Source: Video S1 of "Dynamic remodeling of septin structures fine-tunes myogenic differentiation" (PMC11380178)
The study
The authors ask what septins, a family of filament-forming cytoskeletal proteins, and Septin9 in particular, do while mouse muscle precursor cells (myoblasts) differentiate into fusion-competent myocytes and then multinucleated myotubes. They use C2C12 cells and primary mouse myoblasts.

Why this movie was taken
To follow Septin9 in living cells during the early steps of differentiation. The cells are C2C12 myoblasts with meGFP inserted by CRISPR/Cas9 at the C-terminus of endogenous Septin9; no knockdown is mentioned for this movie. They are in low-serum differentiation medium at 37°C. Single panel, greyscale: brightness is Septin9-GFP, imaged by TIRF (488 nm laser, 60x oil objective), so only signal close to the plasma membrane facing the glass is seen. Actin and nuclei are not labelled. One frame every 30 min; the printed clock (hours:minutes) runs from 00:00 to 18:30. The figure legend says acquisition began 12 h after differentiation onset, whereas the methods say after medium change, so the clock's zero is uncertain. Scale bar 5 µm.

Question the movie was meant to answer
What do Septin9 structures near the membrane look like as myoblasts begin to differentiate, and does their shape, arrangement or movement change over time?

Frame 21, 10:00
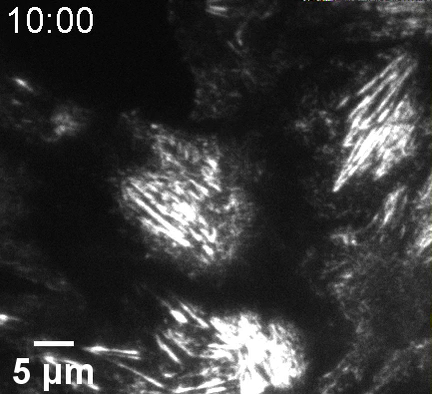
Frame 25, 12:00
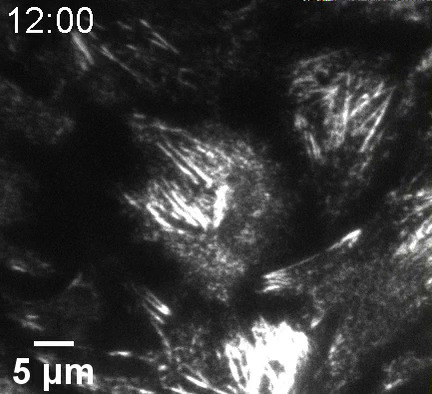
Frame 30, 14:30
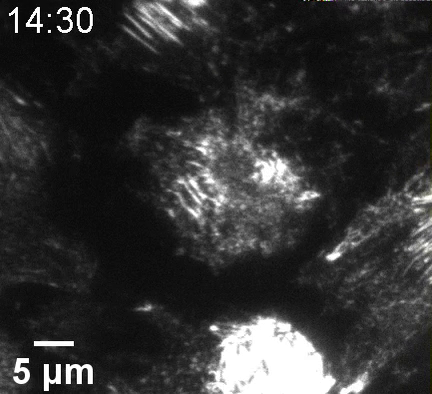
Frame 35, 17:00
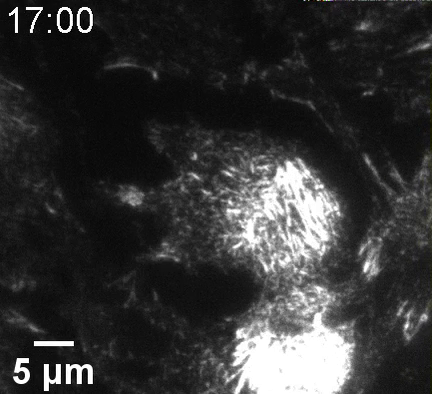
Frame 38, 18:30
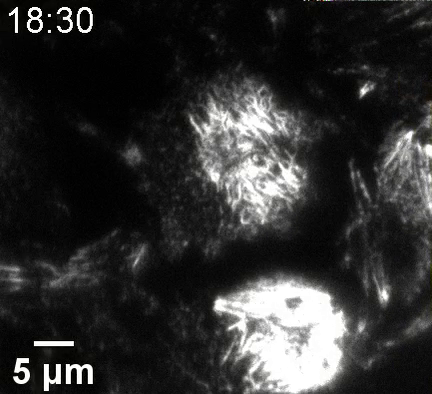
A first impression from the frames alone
The central cell switches from a long-held single filament axis to a mesh or network that does not regain it. Seen: oblique parallel bundles on roughly one axis persist through many rebuilds until about 12:30. From 13:00 the array is short filaments, clusters, mesh and finally an interwoven, curved network, with only a local bundle patch at 17:00. My earlier alignment estimate fell from about 0.4-0.7 to about 0.1-0.3. Inference: this may be a state change (lower traction or a differentiation step) rather than continued fluctuation, because the earlier rebuilds restored the axis. Only one cell shows it clearly, and neighbours still make straight bundles.

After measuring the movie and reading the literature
Ordered septin bundles give way to disordered filaments
In one muscle precursor cell, parallel bundles of the septin cytoskeleton on the underside become shorter, poorly aligned filaments over about two hours and stay mostly disordered for the remaining 5.5 hours filmed; the source paper already shows this same cell as its straight-to-curvy example.

Septins are filament-forming proteins that, in myoblasts, line contractile actin fibres on the underside of the cell. The first reader noted that one central cell held parallel Septin9 bundles for half a day and then lost them.

The pixels bear this out in that one cell. Order has a median of 0.50 in 21 frames from 02:00 to 12:00 and 0.18 in 12 frames from 13:00 on, without overlap; the drop holds for 12 combinations of window size and smoothing. Blurring, noise or clipping of early frames does not reproduce it. By 16:30-17:30 the array is at chance level. The steep part lasts about two hours, from 11:30 to 13:30.

The description needs trimming. The first two hours are less ordered, and frame 1 is as poor as the late ones. The axis turned about 40 degrees before settling. It is not wholly lost: at 18:00 a broad bundled band returns on a weak axis near the old one, and order is rising when the movie ends. Filament pieces shorten but branching does not increase, so 'network' is an impression. A plain round disc, possibly the nucleus, enters the array as order falls, yet order outside it is low too.

What it means cannot be told from this movie, which shows neither actin nor myogenin and has no growth-medium partner. The paper reads it as differentiation, and its fixed cells support that: short, curvy, actin-free septins occur in a subset of myogenin-positive cells. But the right-hand neighbour falls to 0.09-0.14 at 12:30 and, if it is the same cell, has rebuilt straight bundles at 0.63-0.71 by 14:00-14:30 on an axis turned by about 90 degrees. Another cell is disordered in the first two hours, and a perinuclear array in the later fusion movie regains order. Losing order is therefore not by itself a sign of a new state. What differs in the central cell is how long it lasts, 5.5 hours, and how fine the filaments become. Movement-linked remodelling, also reported for Septin7 in migrating C2C12 cells, stays a serious rival.

The paper already presents this result. Figure 4C outlines the same cell and contrasts straight with curved filaments; Figure 4D names them myoblast and myocyte. Rings and curved septins away from actin fibres were described in other cells in 2004. This check adds only a time course in one cell and a neighbour that recovers. Interest is low. Many cells with actin and myogenin reporters, in both media, would decide it.

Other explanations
1. Ordinary remodelling with movement, spreading or nuclear position. For: the right neighbour loses and regains order within about 2 h while moving; a plain disc enters the central array as order falls; central frame 1 is itself poorly ordered (0.21) and orders afterwards. Against: low order lasts 5.5 h here, also outside the disc, and the neighbour's filaments stay long and bundled while reorienting rather than becoming fine and short (by eye). About 40%.
2. Lower traction without differentiation: consistent, untestable, overlaps with 1. About 12%.
3. Imaging artefact (focus, clipping, bleaching): degradation and window controls do not reproduce it, fine filaments stay sharp. About 3%. A view change may affect frame 38 only.

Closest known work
Nearest: PMC11380178 (source, opened): same cell, change and explanation. Left over: only the timing and measurement in one cell, and the neighbour that recovers.
PMC535351 (opened at passages): Septin2 lies on actin fibres but forms O- and C-shapes where actin is remodelled; other septin and cells, no differentiation.
PMC10378681 (opened at passages): Septin7 architecture and actin co-localisation change in migrating C2C12; supports motility as a rival.
PMC9355566 (opened at passages): Septin7 filaments on actin in C2C12, needed for myotube differentiation; no live loss of alignment in the passages read.
PMC7877910 and PMC10912675 (abstracts only): stress fibres forming beneath the nucleus; live single-cell differentiation scoring.

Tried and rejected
- Blur, noise, gain, clipping, disc size, centre and smoothing as causes of the fall: too small.
- The featureless disc alone: order stays low without plain areas.
- Branch density as evidence for a network: no change.
- My earlier statement that the right neighbour simply leaves around 12 h: wrong; followed on, it loses and regains order.
- Bottom cell as control: 44-84% saturated in frames 24-38, so not usable.
- Permanence: cannot be claimed; the record ends 5.5 h after the fall with S rising.
- First automatic mask: failed at frame 33, partial at 29-30; replaced by a fixed disc.

